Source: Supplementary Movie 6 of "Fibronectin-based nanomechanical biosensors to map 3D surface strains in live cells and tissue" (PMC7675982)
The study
The authors make an ultra-thin (about 4 nm when dry) square mesh of fluorescently labelled fibronectin, lay it on the surface of cells or tissues, and follow its deformation by live imaging to measure surface strain.

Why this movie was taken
It is one of several fields of view of contracting human cardiomyocytes in a monolayer on a coverslip (HES3 embryonic stem cell-derived in the text; one figure legend says iPSC-derived). The only signal shown, in grey, is the Alexa-555 fibronectin mesh on top of the cells (lines about 10 µm wide, nominal spacing 100 µm); the cells themselves are not visible. Single panel, wide-field fluorescence, 20x objective. The printed clock runs from 0.0 to 29.9 s over 300 frames, about 0.1 s apart. Scale bar 100 µm. The caption does not say whether the cells were electrically paced. Bends and irregularities in the mesh in the first frame precede the recording.

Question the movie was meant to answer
How does the mesh move over time in this field, and how does its motion compare from place to place?

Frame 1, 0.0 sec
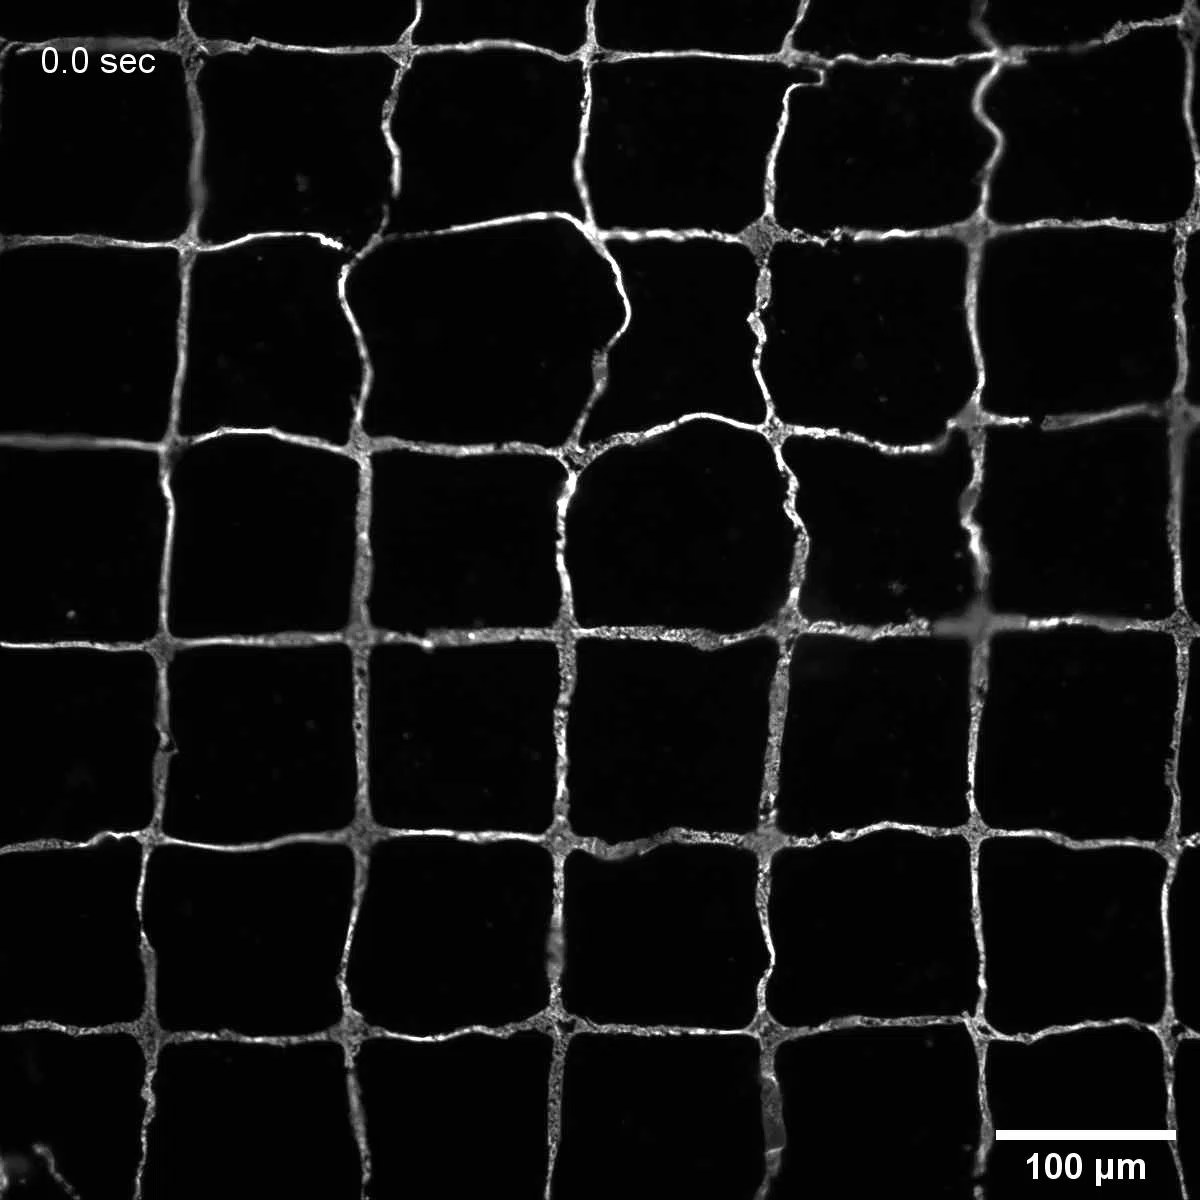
A sheet of human stem cell-derived cardiomyocytes lies unseen beneath this fibronectin mesh. In cardiomyocytes generally, each action potential lets calcium in through L-type channels and triggers further release from the sarcoplasmic reticulum; calcium binding to troponin frees actin for myosin, sarcomeres shorten, and calcium reuptake lets them relax. Gap junctions spread excitation between neighbours, while adherens junctions and desmosomes carry the force. Stem cell-derived cells are typically immature, with imperfectly aligned myofibrils, and often beat spontaneously. Because the mesh is so thin, it should follow the cell surface without much resisting it. Junctions moving together would mean that tissue is carried along, whereas changing distances between them would mean local shortening or stretch.

At this instant the phase of the beat cannot be told, since one frame has no resting reference. The lattice is largely continuous, with junctions roughly 110 µm apart, so each square probably spans several cells. The bowed strands and broken links in the upper half were there before recording and may reflect transfer, earlier cell remodelling or uneven attachment; they are not evidence of contraction now. A few blurred junctions toward the right suggest an uneven surface height, where in-plane motion will be harder to read.

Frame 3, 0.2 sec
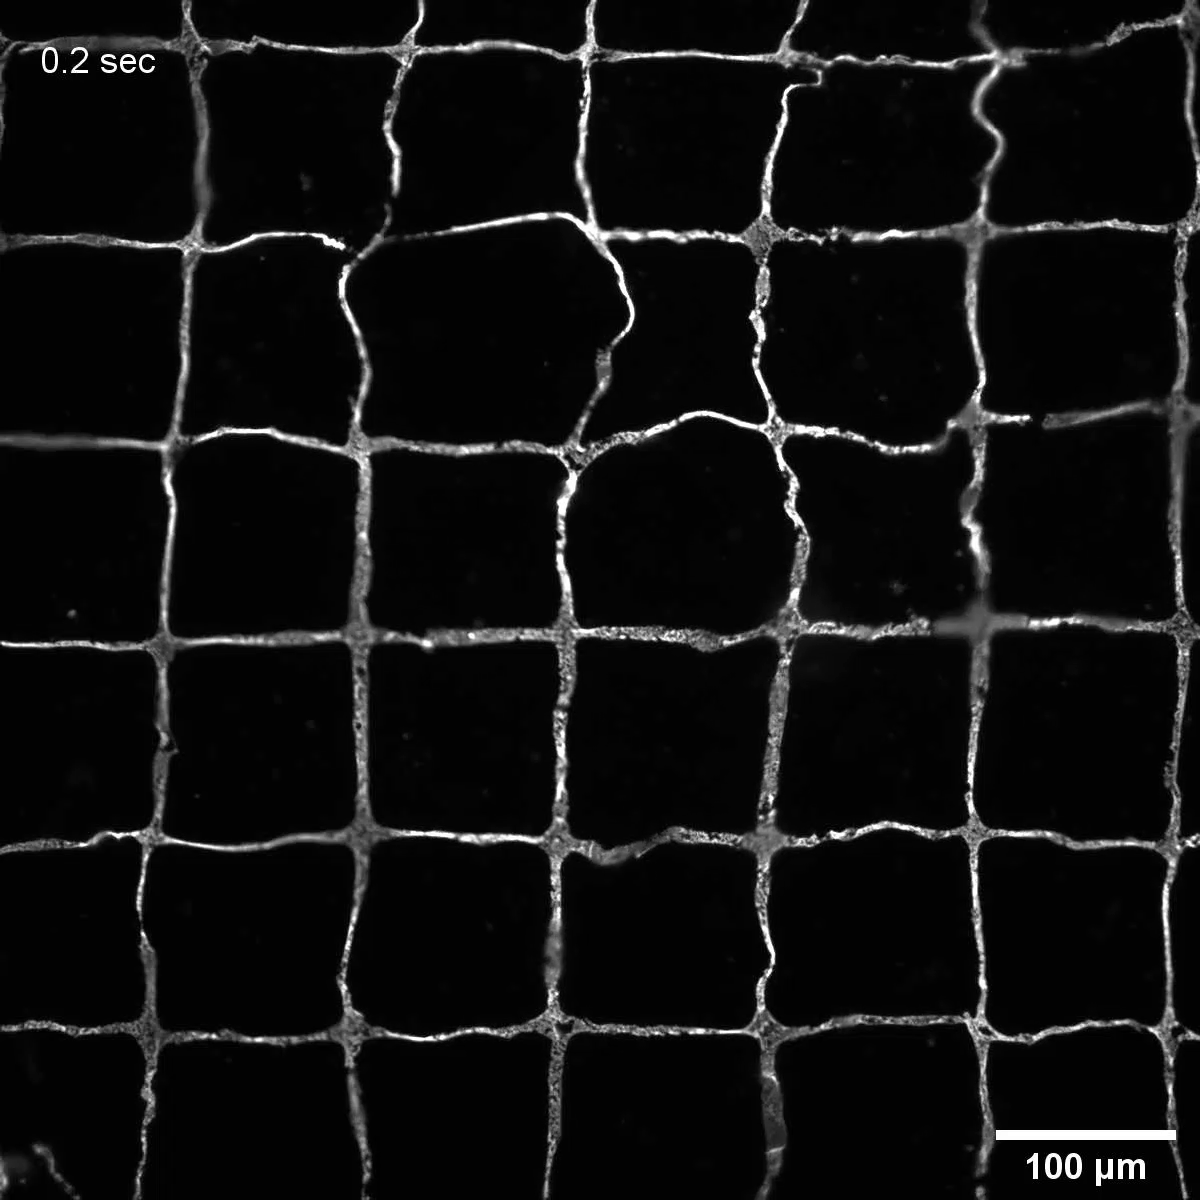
The cardiomyocytes are shortening in the tissue between the large distorted square and the next mesh column, and the surface on both sides is drawn toward it. Over 0.2 s the junction left of the square and the bowed strand on its far side move 2.0 to 2.4 µm toward the centre, while the second-row junction of the next column moves about 1.2 µm the other way. The tissue between the square's far corner and that junction therefore loses roughly 2.5% of its length.

This speed fits a phase of a beat, probably sarcomeres shortening in a local group of cells, though relaxation from an earlier contraction could look the same until the motion reverses. The near strand of the square moves only about 0.1 µm, so cells under the square are being stretched by about 1%, perhaps pulled through cell-cell junctions by stronger neighbours.

Most lower-row junctions move less than about 0.8 µm, so stage drift is an unlikely cause. Two in the lower middle shift about 1.5 µm outward and downward, which suggests a second pull there. The bends and breaks keep their shape.

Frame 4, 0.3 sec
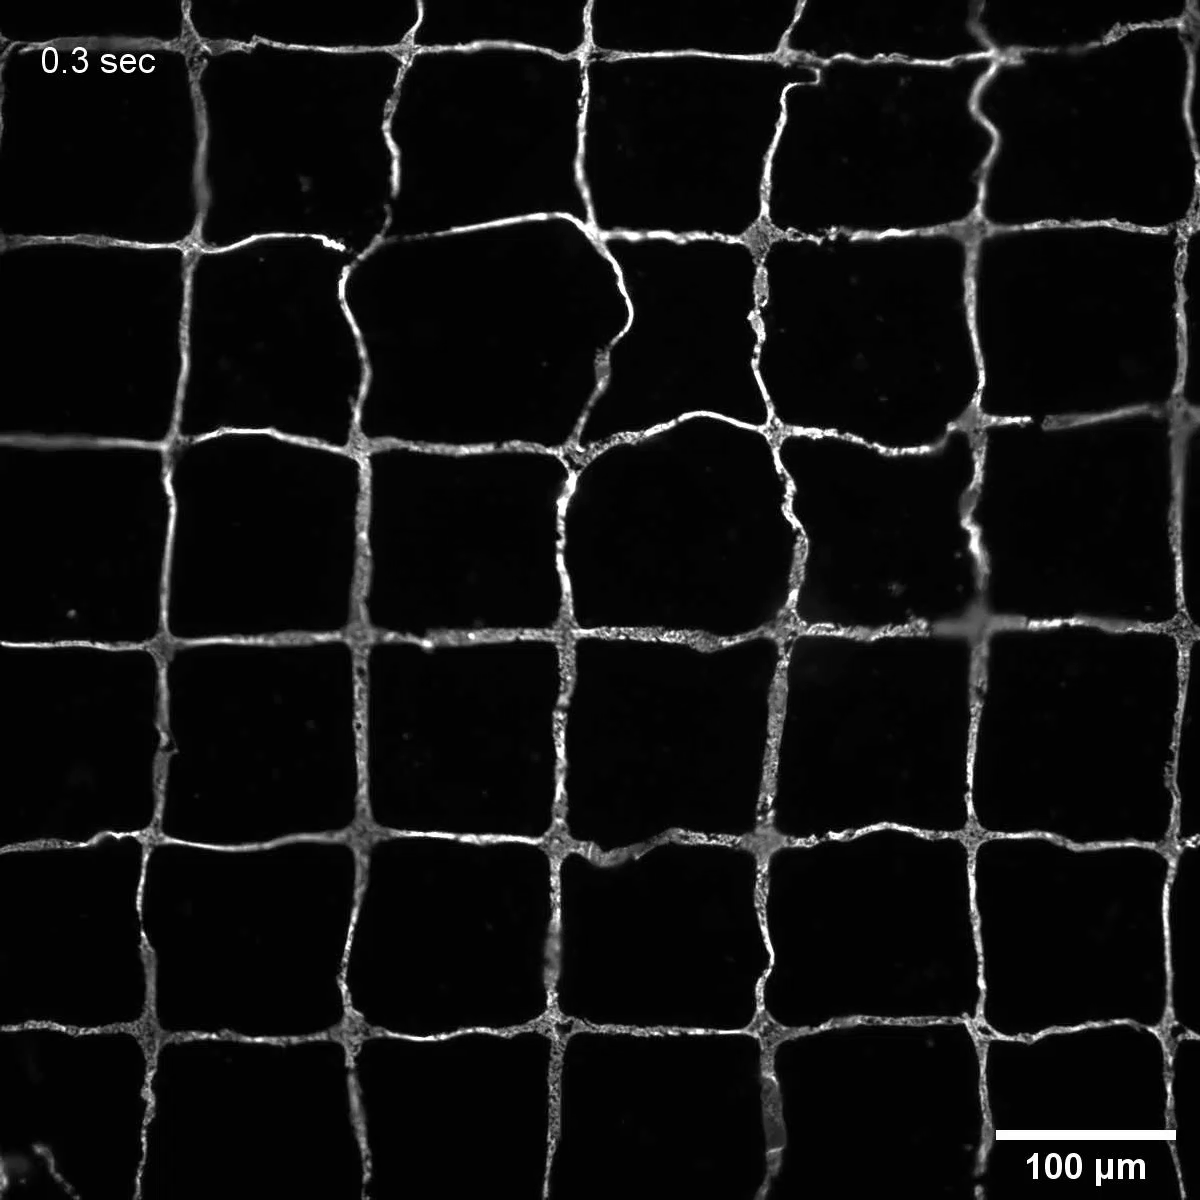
The cardiomyocytes in the right half have begun to relax while those at the upper left are still contracted. In 0.1 s the top-row junction of the column beside the broken link moves back up by about 1 µm, and the junction beside the link moves down by 1.5 µm. These two had approached each other by about 1.6 µm in the previous 0.2 s and now part by more than that, so this is a return stroke and not a new pull. The sideways shift toward the field's centre belongs to the same recoil. The junctions below follow, by about 0.9 µm in the fourth row and 1.6 µm in the fifth.

The upper-left junctions have moved back by only 0.2 µm or less, so contraction probably lasts longer there.

Conduction is unlikely to set this order: in stem cell-derived cardiomyocyte sheets excitation travels at about 0.2 m/s [PMC7511828], which would cross this field in a few milliseconds. In similar monolayers on rigid surfaces, patches start almost together but contract with different shapes despite matching action potentials, probably because adhesion to the substrate is uneven [PMC9299844]. That may apply here.

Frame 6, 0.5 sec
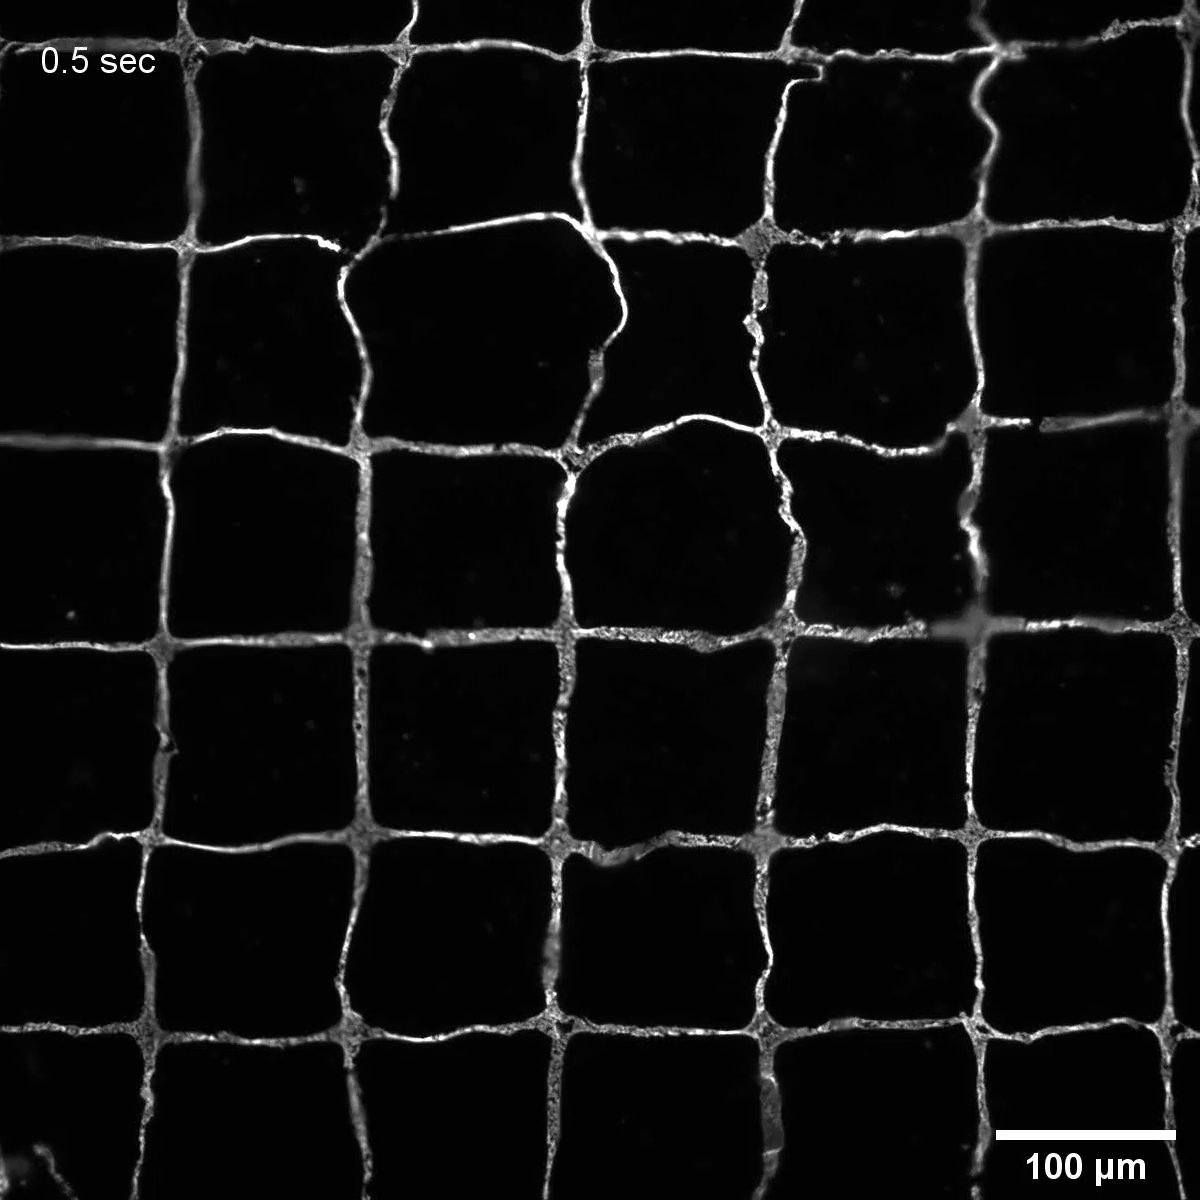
The cardiomyocytes across the upper sheet are now relaxing, and a separate group at the lower left has started to move. Upper-left junctions return 2 to 3 µm outward; at the upper right the top-row junction rises about 3 µm while the junction beside the broken link keeps settling downward, so the tissue between them lengthens by nearly 2%. This return stroke strengthens the contraction reading, although pulling by cells outside the field could contribute. Calcium is probably being pumped back into the sarcoplasmic reticulum by SERCA and extruded by the sodium-calcium exchanger, while stretched neighbours and elastic titin restore length.

The return is uneven. The bowed strand on the far side of the distorted square moves back about 3 µm over 0.2 s, while the near strand hardly shifts, so the square narrows by roughly 2% as the stretch on its cells is released.

Meanwhile the second bottom-row junction from the left, still until 0.4 s, moves outward and down by about 1 µm, and its corner neighbours move by about 0.5 µm. This happens as the upper sheet reaches rest, so it may be a late contraction of another cell group.

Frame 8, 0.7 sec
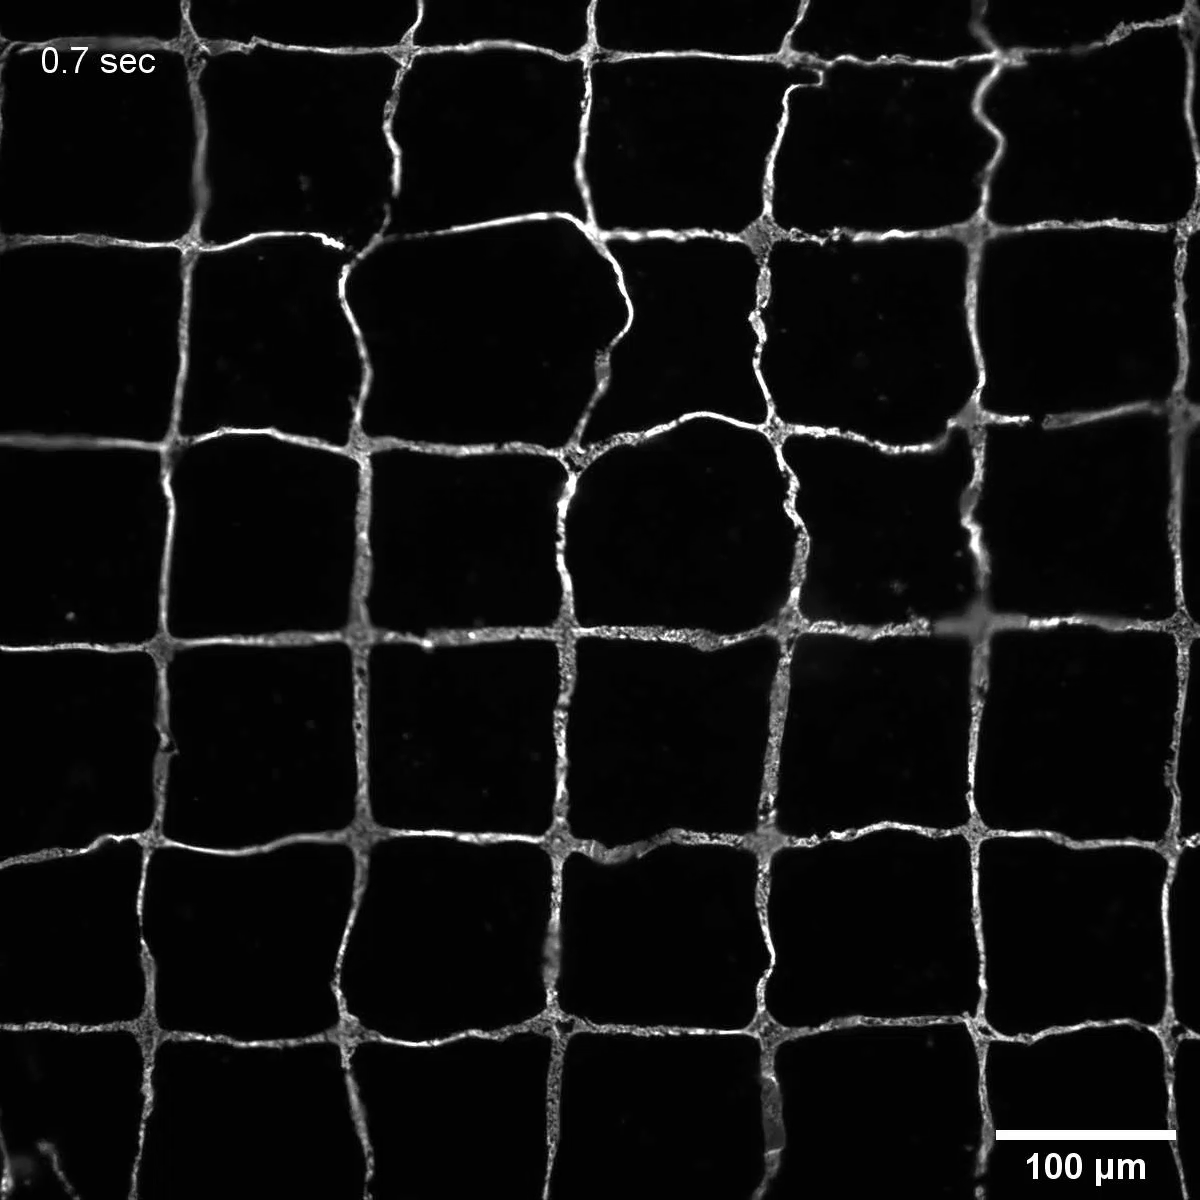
The cardiomyocytes in two parts of the sheet are now contracting out of step. The upper region has reversed and is drawing together again: upper-left junctions shift about 2 µm toward the centre, mostly in the last 0.1 s, while in the right half the top-row junction moves down and the one beside the broken link moves up, shortening the tissue between them by nearly 3%. The far strand of the distorted square is pulled out about 3 µm while the near strand stays put, so the cells there are stretched again, probably by stronger neighbours.

The lower-left group, which started at about 0.5 s while the upper sheet was still at rest, has kept going. Its second bottom-row junction has moved a further 2 µm outward and down, and the two junctions at the left edge have approached each other by about 2%. Shortening with a different start time points to separate activation and not passive pulling. The excitation may have reached these cells late, or they may pace themselves.

The upper movement is probably the start of a second beat. The upper-left junctions pass the same position about 0.6 s after the first frame, implying roughly 1.6 Hz; a further cycle is needed. The middle rows at the left barely move.

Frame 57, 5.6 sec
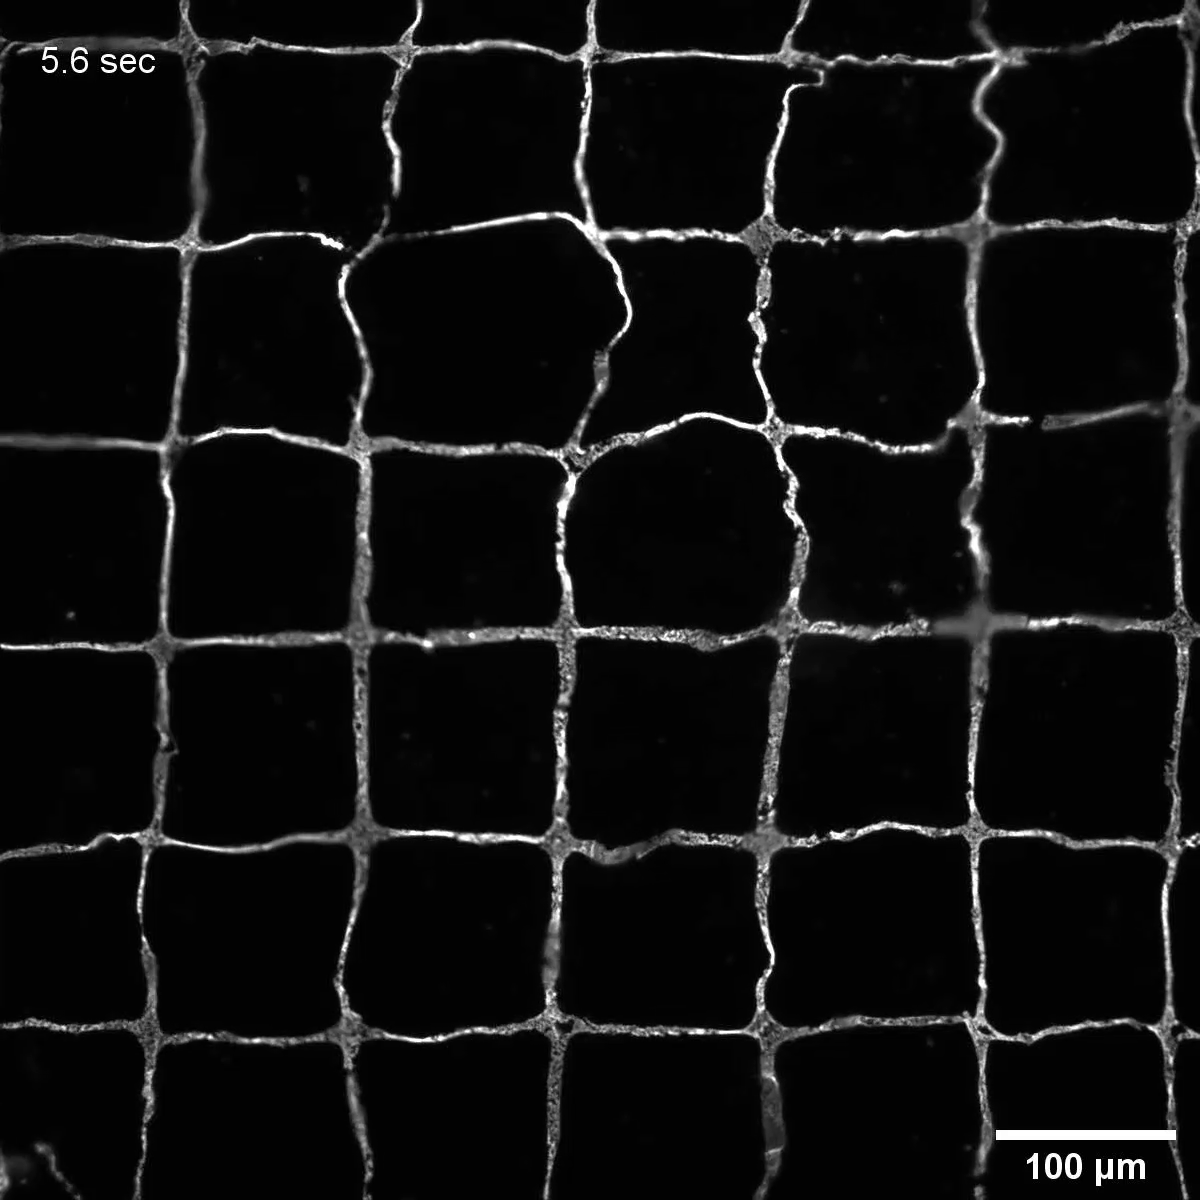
The cardiomyocytes of the upper sheet have beaten about seven more times, while the lower-left group has contracted only three times, after every second upper beat. Its bottom-row junction moves about 2 µm outward near 2.2, 3.8 and 5.1 s, each about 0.1 s after an upper contraction begins, and lies almost flat through the beats between. The upper sheet shows no such alternation.

Excitation probably enters the lower-left cells only on alternate beats, because they or the tissue leading to them have not recovered in time. In stem cell-derived atrial-like sheets, fast pacing through a narrow bridge produces delayed and then 2:1 conduction [PMC6610482]. Alternating calcium release is another possibility, but it would more often give strong and weak beats than nearly complete silence.

Upper intervals range from about 0.6 to 0.8 s. This unevenness suggests spontaneous beating or irregular capture of pacing. The far strand of the distorted square again moves out over about 0.2 s, returns over 0.3 s, then starts out again.

Outside the lower left, junctions match their positions at 0.7 s to within 1 µm, so the deformation is elastic and recoverable, with no slippage, tearing or contracture.

